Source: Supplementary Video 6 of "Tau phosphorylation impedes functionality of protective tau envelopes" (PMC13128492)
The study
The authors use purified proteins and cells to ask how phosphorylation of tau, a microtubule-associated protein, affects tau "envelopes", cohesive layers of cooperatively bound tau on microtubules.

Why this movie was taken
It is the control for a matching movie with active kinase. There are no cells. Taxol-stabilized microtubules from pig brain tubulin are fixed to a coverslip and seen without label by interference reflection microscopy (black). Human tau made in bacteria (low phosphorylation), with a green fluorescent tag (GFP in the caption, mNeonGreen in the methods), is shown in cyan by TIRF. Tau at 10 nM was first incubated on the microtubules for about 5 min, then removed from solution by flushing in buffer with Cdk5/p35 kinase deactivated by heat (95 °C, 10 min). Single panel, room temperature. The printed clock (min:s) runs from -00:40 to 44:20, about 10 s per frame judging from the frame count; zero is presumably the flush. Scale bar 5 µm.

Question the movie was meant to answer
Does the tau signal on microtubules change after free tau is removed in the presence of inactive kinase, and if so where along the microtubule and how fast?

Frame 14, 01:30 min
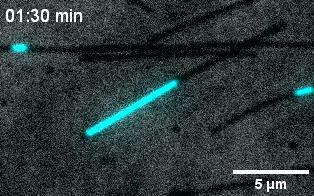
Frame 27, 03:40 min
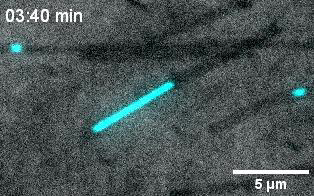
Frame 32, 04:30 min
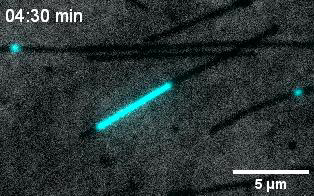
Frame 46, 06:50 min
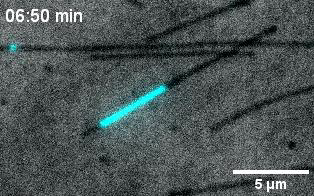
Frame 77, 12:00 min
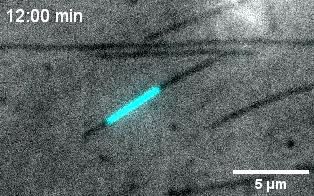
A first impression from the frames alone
Lost envelope length grows roughly as the square root of time since tau removal, with one curve for long and short envelopes. The lengths in the notes (about 8 µm at the flush; 6.9-7 at 01:30; 5.8 at 04:30; 5.1 at 06:50; 4.3 at 12:00; 2.7-2.8 at 19:10; 2.2-2.3 at 26:30; 1.8 at 32:10; 1.0 at 39:30; 0.6 at 44:20) give a lost length of about 0.8-1.2 µm times the square root of minutes throughout. The same curve predicts that the roughly 2.3-2.5 µm short envelope should be nearly exhausted at about 4-5 min, when it becomes a fading resolution-limited spot. A constant off-rate at two edges would give a straight line. Loss proportional to length would make short envelopes shrink more slowly. Neither fits, so retreat appears to depend on time since removal rather than envelope size. Guesses: tau contacts mature; the lattice equilibrates slowly from the edges inward; released tau slowly builds up in the chamber; or repeated illumination makes the remaining tau stickier.

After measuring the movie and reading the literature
Tau coats shrink more slowly with time
After free tau is washed away, the tau coats in this one movie lose their edges quickly at first and several times more slowly later, but in pauses and bursts that differ from edge to edge, so neither a square-root law nor one shared curve for long and short coats is established.

What could not be tested comes first: there is no second inactive-kinase removal movie, free tau was not measured, and no second flush or sparse imaging exists. Everything here is one movie.

When free tau is flushed out, envelopes come apart from their ends. The first reader proposed that lost length grows as the square root of time, with one curve for long and short envelopes.

The slowing is there. All 5 edges that could be measured both early and later, on 3 microtubules, were slower at 3-4.5 min than at 0.3-1.5 min, though one only slightly. The long envelope's loss fell from 0.86 to 0.07 µm/min by 25-31 min. Three thresholds agree and the envelope's width is stable until 31 min. Later the microtubule seems to lift off, and lengths are unreliable.

The square root is not established. Its coefficient is nearly steady after 4.5 min, but logarithmic, power and bi-exponential forms do as well or better, and the law fails before 1.5 min without a lag. The exponent runs from 0.5 to 1.1 by choice of zero time and window. Loss is stepwise: 0.09 µm/min near 8.5 min, 0.26 near 15, almost zero at 20.5.

One shared curve fails for the one pair available. The short envelope had lost more at 0.5 min (0.47 against 0.17 µm) and less at 6 min (1.70 against 2.81); its left edge stood still from about 0.5 to 6.5 min.

Time since removal, rather than length alone, does seem to matter: at similar length, the young short envelope shrank about eight times faster than the old long one. That is one pair on different microtubules.

I withdraw an earlier claim. Edges with active kinase do not each move at constant speed: tracked singly, 7 edges ranged from 0.13 to 1.78 µm/min, and 2 slowed. Edge-to-edge variation is therefore common to both movies.

My reading (inference, about 50%) is a flush transient with some free tau left or returning, plus local holding of single edges. The flush is a single 20 µl exchange, and binding is steep near 1 nM. Maturation is possible but less likely.

The source paper prints this envelope's curved kymograph without comment in any passage I found, and summarises each envelope by one average rate over 5-45 min. If slowing is general, that number depends on the window: about 8 nm/s over five minutes here, about 3 over the whole movie. Whether it is general is unknown. Length-time curves from the 123 recorded envelopes would decide.

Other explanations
1. Maturation or lattice relaxation from the edges (reader's guess). For: one same-length, different-age pair. Against: stalls, re-acceleration, short/long mismatch; different microtubules. About 15%.
2. Static heterogeneity alone (weak parts go first). For: edge-specific stalls; active-kinase edges also differ from each other, 0.13-1.78 µm/min. Against: 5 of 5 edges fastest early. About 20%.
3. Loss proportional to length. For: single exponential nearly equals sqrt over 0.3-31 min (0.176 vs 0.172). Against: the same-length pair differs about eightfold. About 3%.
4. Light-induced stickiness. Not testable here. About 4%.
5. Measurement artefact before 31 min. Against: width 9.5-11 px, three thresholds agree, length is independent of registration. About 3%.
6. True square root from a diffusion-like process. For: near-constant coefficient after 4.5 min. Against: poor before 1.5 min, equalled by log and power fits. About 5%.

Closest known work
Nearest, opened: PMC13128492 (source). Same: this envelope's kymograph, boundary disassembly, mean rates. Left as new: only the measured slowing and edge-specific stalls in one movie.
PMC13714281 (opened, passages): tau dwell times in envelopes depend on phosphorylation; no retreat-versus-time curve in the passages read.
PMC13619133 (opened, passages): hyperphosphorylated tau forms no envelopes and dissociates faster; no edge kinetics in the passages read.
PMC6713733 (opened, passages): adsorption-desorption model of tau with two binding modes; no envelope edges in the passages read.
Not opened: the founding envelope and condensate papers (2019, 2022), known from memory; two guessed ids were unavailable. They may show similar kymographs, so novelty is provisional.

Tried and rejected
Withdrawn: constant edge speed with active kinase. The 0.72-0.94 µm/min of a check is total loss divided by the number of edges, an average that hid 0.13-1.78 µm/min among single edges, so it does not serve as a straight-line control. One of eight edges there could not be tracked.
First registration was biased; fixed and verified on a shifted test image.
Nine fit forms compared; no smooth form reaches the noise over the full range (the best local fit, two slopes over 8-31 min, has rms 0.054).
Blur as the cause of the short/long mismatch: integrated intensity gives the same short length as the edges (0.90 vs 0.91 µm at 3 min; 0.73 vs 0.72 at 4.5), so rejected.
Also against generality: the long envelope's first 10 min average about 6 nm/s, above the published no-kinase mean over 10 min, read as about 2 nm/s, so its fast start may not be typical.

